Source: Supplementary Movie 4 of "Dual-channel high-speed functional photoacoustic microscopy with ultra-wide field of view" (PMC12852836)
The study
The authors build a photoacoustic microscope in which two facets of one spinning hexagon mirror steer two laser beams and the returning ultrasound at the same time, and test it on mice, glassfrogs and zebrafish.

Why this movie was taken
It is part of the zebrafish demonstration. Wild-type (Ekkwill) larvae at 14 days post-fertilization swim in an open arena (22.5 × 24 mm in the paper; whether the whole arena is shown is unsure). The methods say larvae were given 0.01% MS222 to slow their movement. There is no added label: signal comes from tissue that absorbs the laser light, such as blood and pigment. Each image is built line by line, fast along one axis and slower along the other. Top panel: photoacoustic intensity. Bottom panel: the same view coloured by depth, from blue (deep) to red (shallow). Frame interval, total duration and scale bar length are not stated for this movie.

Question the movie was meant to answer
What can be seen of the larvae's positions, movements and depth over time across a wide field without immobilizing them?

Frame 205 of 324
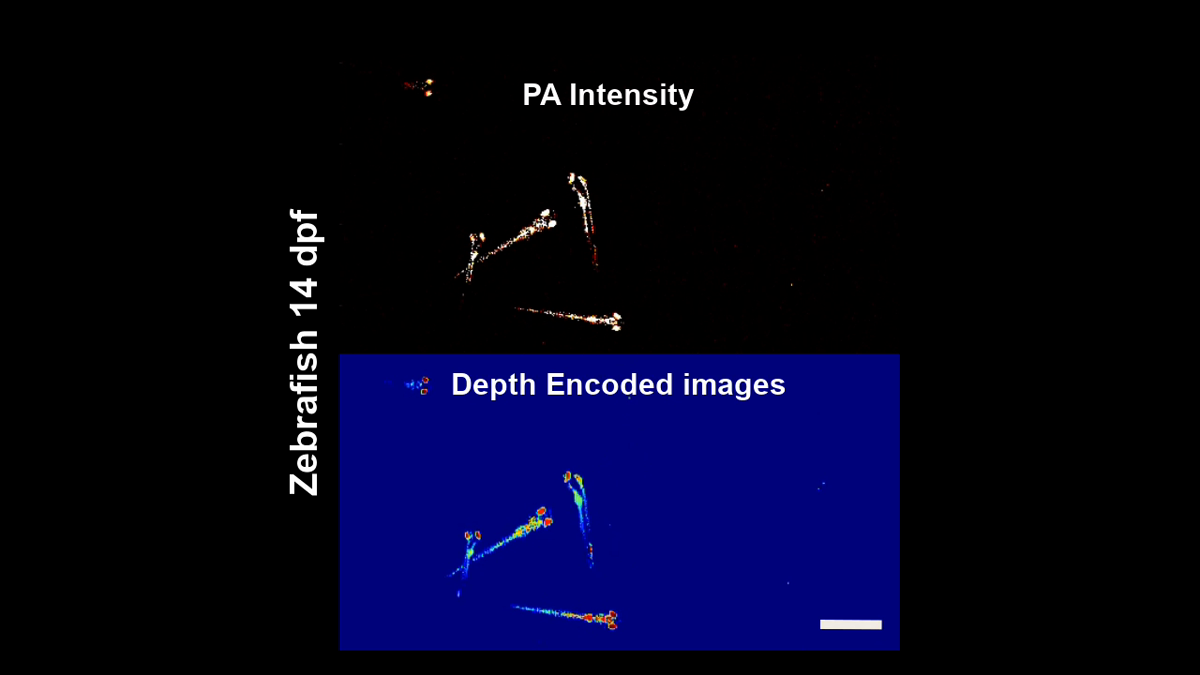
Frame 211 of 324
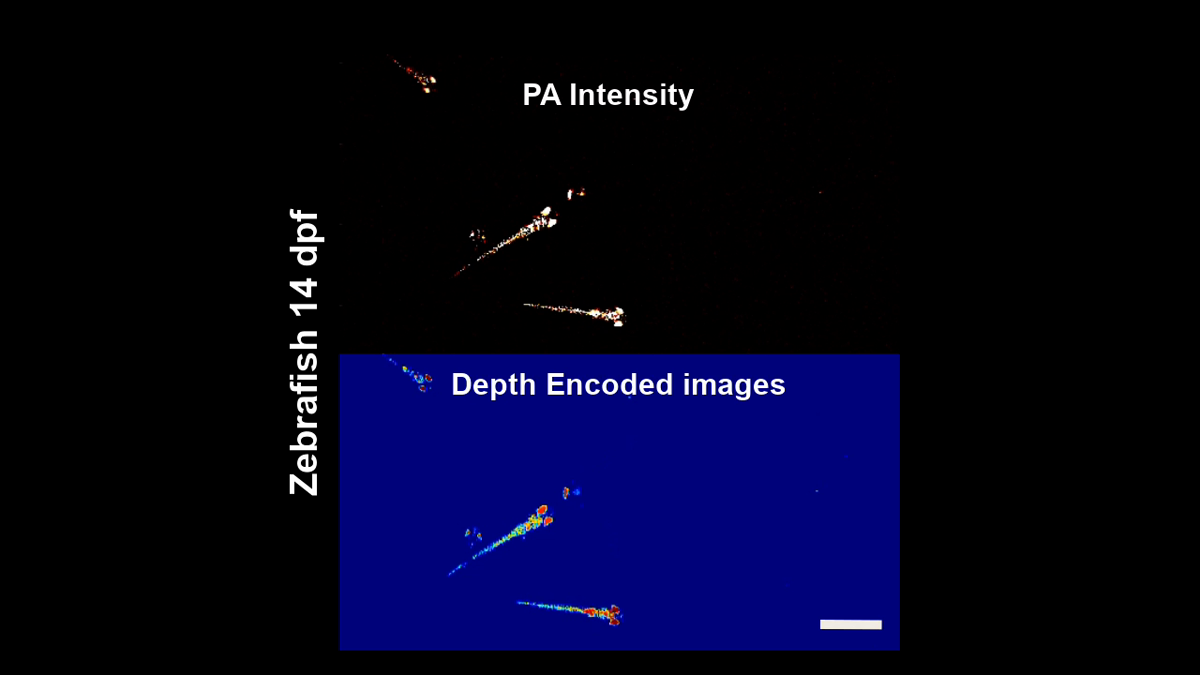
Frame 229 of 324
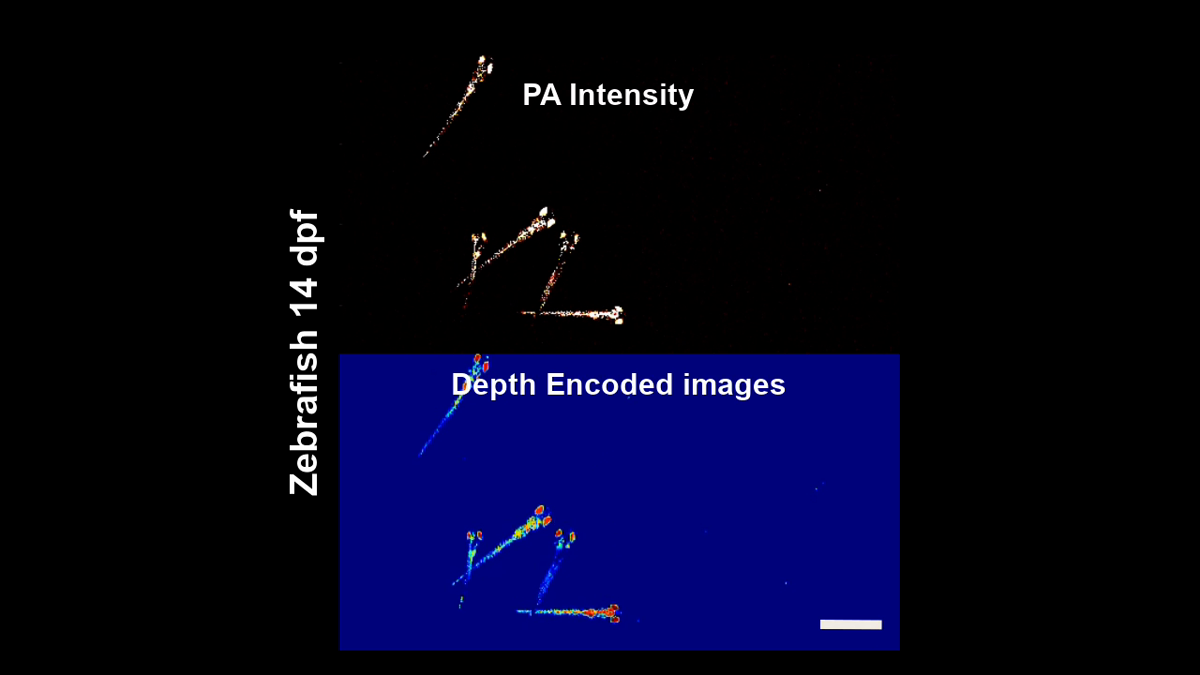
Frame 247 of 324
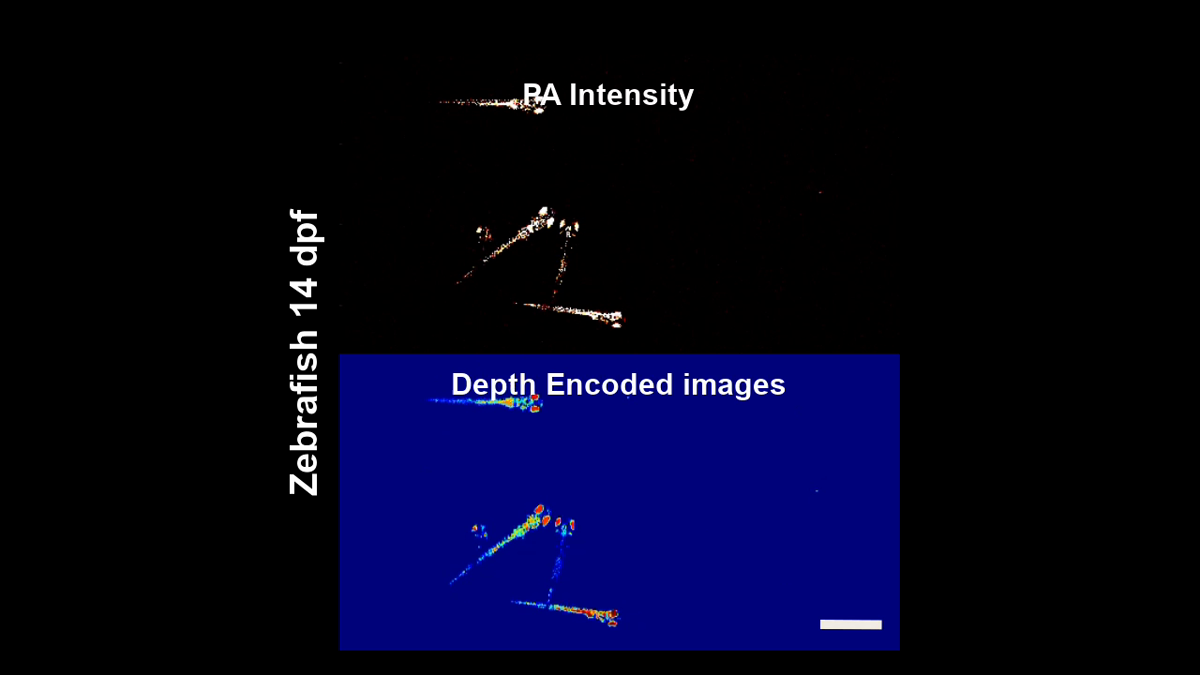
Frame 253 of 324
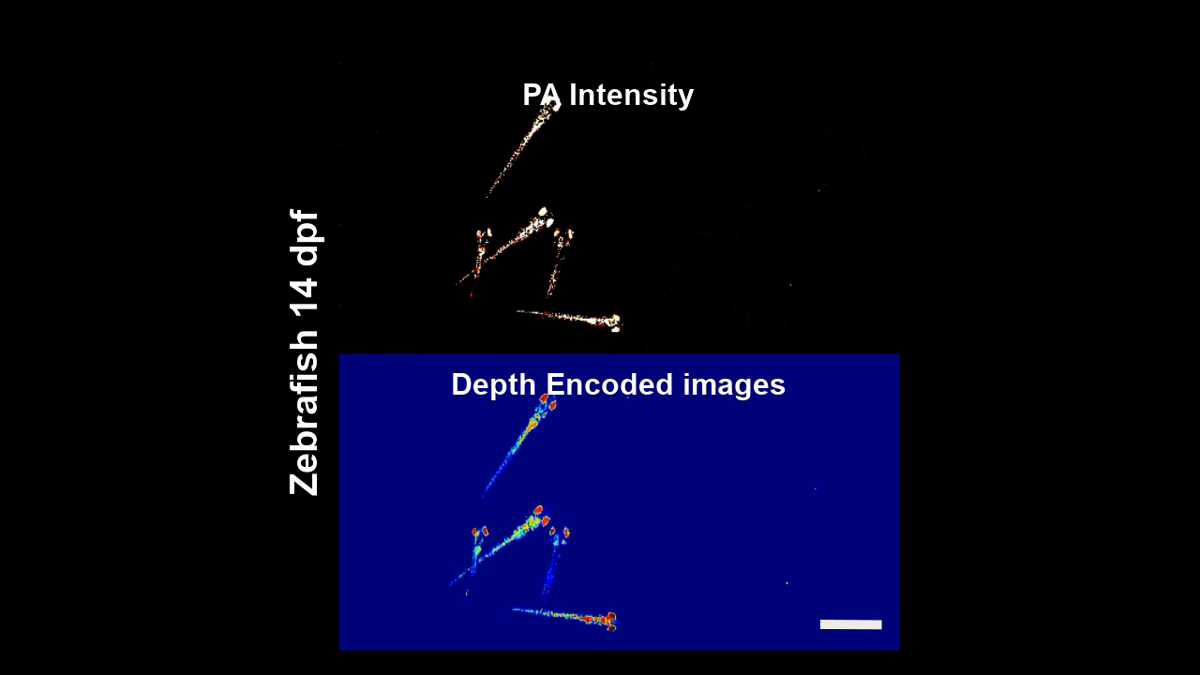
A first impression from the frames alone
Heading swings of one freely moving larva are locked to alternate image passes. Seen: from about frame 205, nearly every successive view turns the far-corner larva's straight body the opposite way. Views that point it more toward the arena edge (229, 246, 253, 277, 291, 301, 313) coincide with the visible trunk of the larva by the central tail. Views that point it less so (237, 247, 271, 295, 319) coincide with that trunk's loss. Frames 301 to 307 are an exception with almost no swing. The parked central larva does not rock this much. Inference: each pass may push loosely floating fish through water motion, or a fish may respond to the sweeping light or sound. That would make the scan a periodic stimulus, not a neutral observer. Spontaneous turning in such strict rhythm is less likely.

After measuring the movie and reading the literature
Sedated fish shift in step with scanner passes
In one movie of sedated young zebrafish, one larva swings its body and two others change position or visibility on every other imaging pass, probably because the stage carrying the sample reverses and moves the water, although no test of that cause could be run.

The tests that would settle the cause (stage on and off, dead larvae, beads, an outside camera) cannot be run on these files, and the heading swings do not repeat in the one other zebrafish movie. What follows is a confirmed pattern with an inferred cause.

The first reader saw one larva reverse its heading on nearly every view, in step with a second larva losing its trunk. Both are in the pixels. The movie is 53-54 views, six frames each. From frame 229 the far-corner larva points more toward the top edge on even views in 14 of 15 steps, by 22 degrees on average; its tail swings about 38 pixels in y while its head y hardly changes. The smaller larva's trunk is bright in 16 of 16 even views and nearly absent in 16 of 16 odd views from view 22, while a neighbour's tail in the same rows persists.

A third larva, at the bottom, sits 4.7 pixels lower on even views in 19 of 20 steps and 5.6 lower in 15 of 15 later ones. It shows no rotation in the first stretch and only 1.4 degrees in the second. The central larva moves about 1 pixel and turns 0.6 degrees, and a near-vertical larva shows no significant tilt. So 3 of 5 larvae alternate beyond the alignment offset, and only 1 of 5 swings widely.

The paper's stage carries the sample and reverses after every volume, under a water-immersed scanner. Image y is probably its axis (inferred). Alternation runs in y, 47 passes to 2, not x. Water moving relative to the dish, pushing loosely held fish, is the simplest account. Active turning into the flow, or a response to light or sound, remains possible.

Misalignment between forward and backward scans is real, about 1 pixel in frog tissue. It cannot make one larva swing beside still neighbours. It could, however, account for most of the y shift in Movie 3, 49 passes to 10 but 1.5 pixels. A debris speck in movie 4 moves about 2 pixels the opposite way, which uniform flow does not explain.

The paper's text, Fig. 1, Fig. 4, graphical abstract and supplement text do not report this. Flow is known to drift and turn larval zebrafish, and bidirectional photoacoustic scans are known to misalign. What is left is a caution from one movie: some recorded movement may be made by the scan.

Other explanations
1. Forward/backward image misalignment. Real: frog ~1 px, central fish 1.05 px y. Too small for a 22 degree mean swing, or for 4.7-5.6 px beside a ~1 px neighbour, unless the distortion varies strongly with position; no static object lies beside the bottom larva to exclude that locally. As cause of the far-fish swing 4%; it may explain most or all of Movie 3 (residual zero if the offset is 1.5 px).

2. Rolling-shutter skew from drift. Far fish drifts about 15 px per pass over at least 298 px: a few degrees by estimate, not tested by simulation. Fast motion within a pass could add more. 6%.

3. Active rheotaxis in lightly sedated fish. Same posture predicted: head up when the tail is carried down. Tail swinging about a steady head favours passive streaming but does not decide. 15%.

4. Response to the sweeping laser light or sound. Also reverses with the pass; not testable here. 10%.

5. Spontaneous turning that happens to alternate. 14/15 steps, p=0.0006, but the window was chosen after seeing the swings, so p is optimistic. 10% for the far fish; it does not explain 16/16 against 16/16 in the small fish or 19/20 and 15/15 in the bottom fish.

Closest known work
Nearest: PMC4763089 (passages opened). Larval zebrafish in suction flow; without visual and flow cues they drift passively, and elongated bodies can be turned passively by sheared flow. Same: flow moves and orients larvae. Left as new: parity-locked displacement during a reversing imaging scan, seen in one movie.
PMC9519743 (passages opened): forward and backward photoacoustic scans misalign. Same: pass-direction dependence; differs: image offset, not animals moving.
PMC9292998 (passages opened): model in which orientation to flow can be passive.
PMC4351627 (passages opened): larvae approach minute water motions; fast local stimuli.
PMC9514119 and PMC12858796, passages opened: imaging of swimming larvae; no scan-locked posture in the passages read.
PMC3281009 (searched for anaesthesia terms, no match) and PMC3343021 (abstract only): larval rheotaxis.

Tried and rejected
Repeated frames: counted and removed. Uniform alignment offset: measured on central fish, specks, Movie 3 dots and frog; too small for movie 4's main effects. Sideways alternation: absent. Line dropout for trunk loss: neighbouring tail persists. Heading lock in Movie 3: not significant in 260 fish-steps (cosine term p=0.54, constant p=0.10); only 10 left-facing, so low power for direction-dependent rotation. Whole-body recheck lowered the bottom fish's rotation from 4.9 to 1.4 degrees, and found none in k16-36. An early central-fish angle of 4.6 degrees (p=0.056) came from a box that admitted other signal and early views; with the larva isolated it is 0.6. Near-vertical larva: not significant. Depth by colour: bottom 154 even, 162 odd; central 146, 148; uncalibrated; small-fish measure failed. A frog script ran out of memory and was rerun.

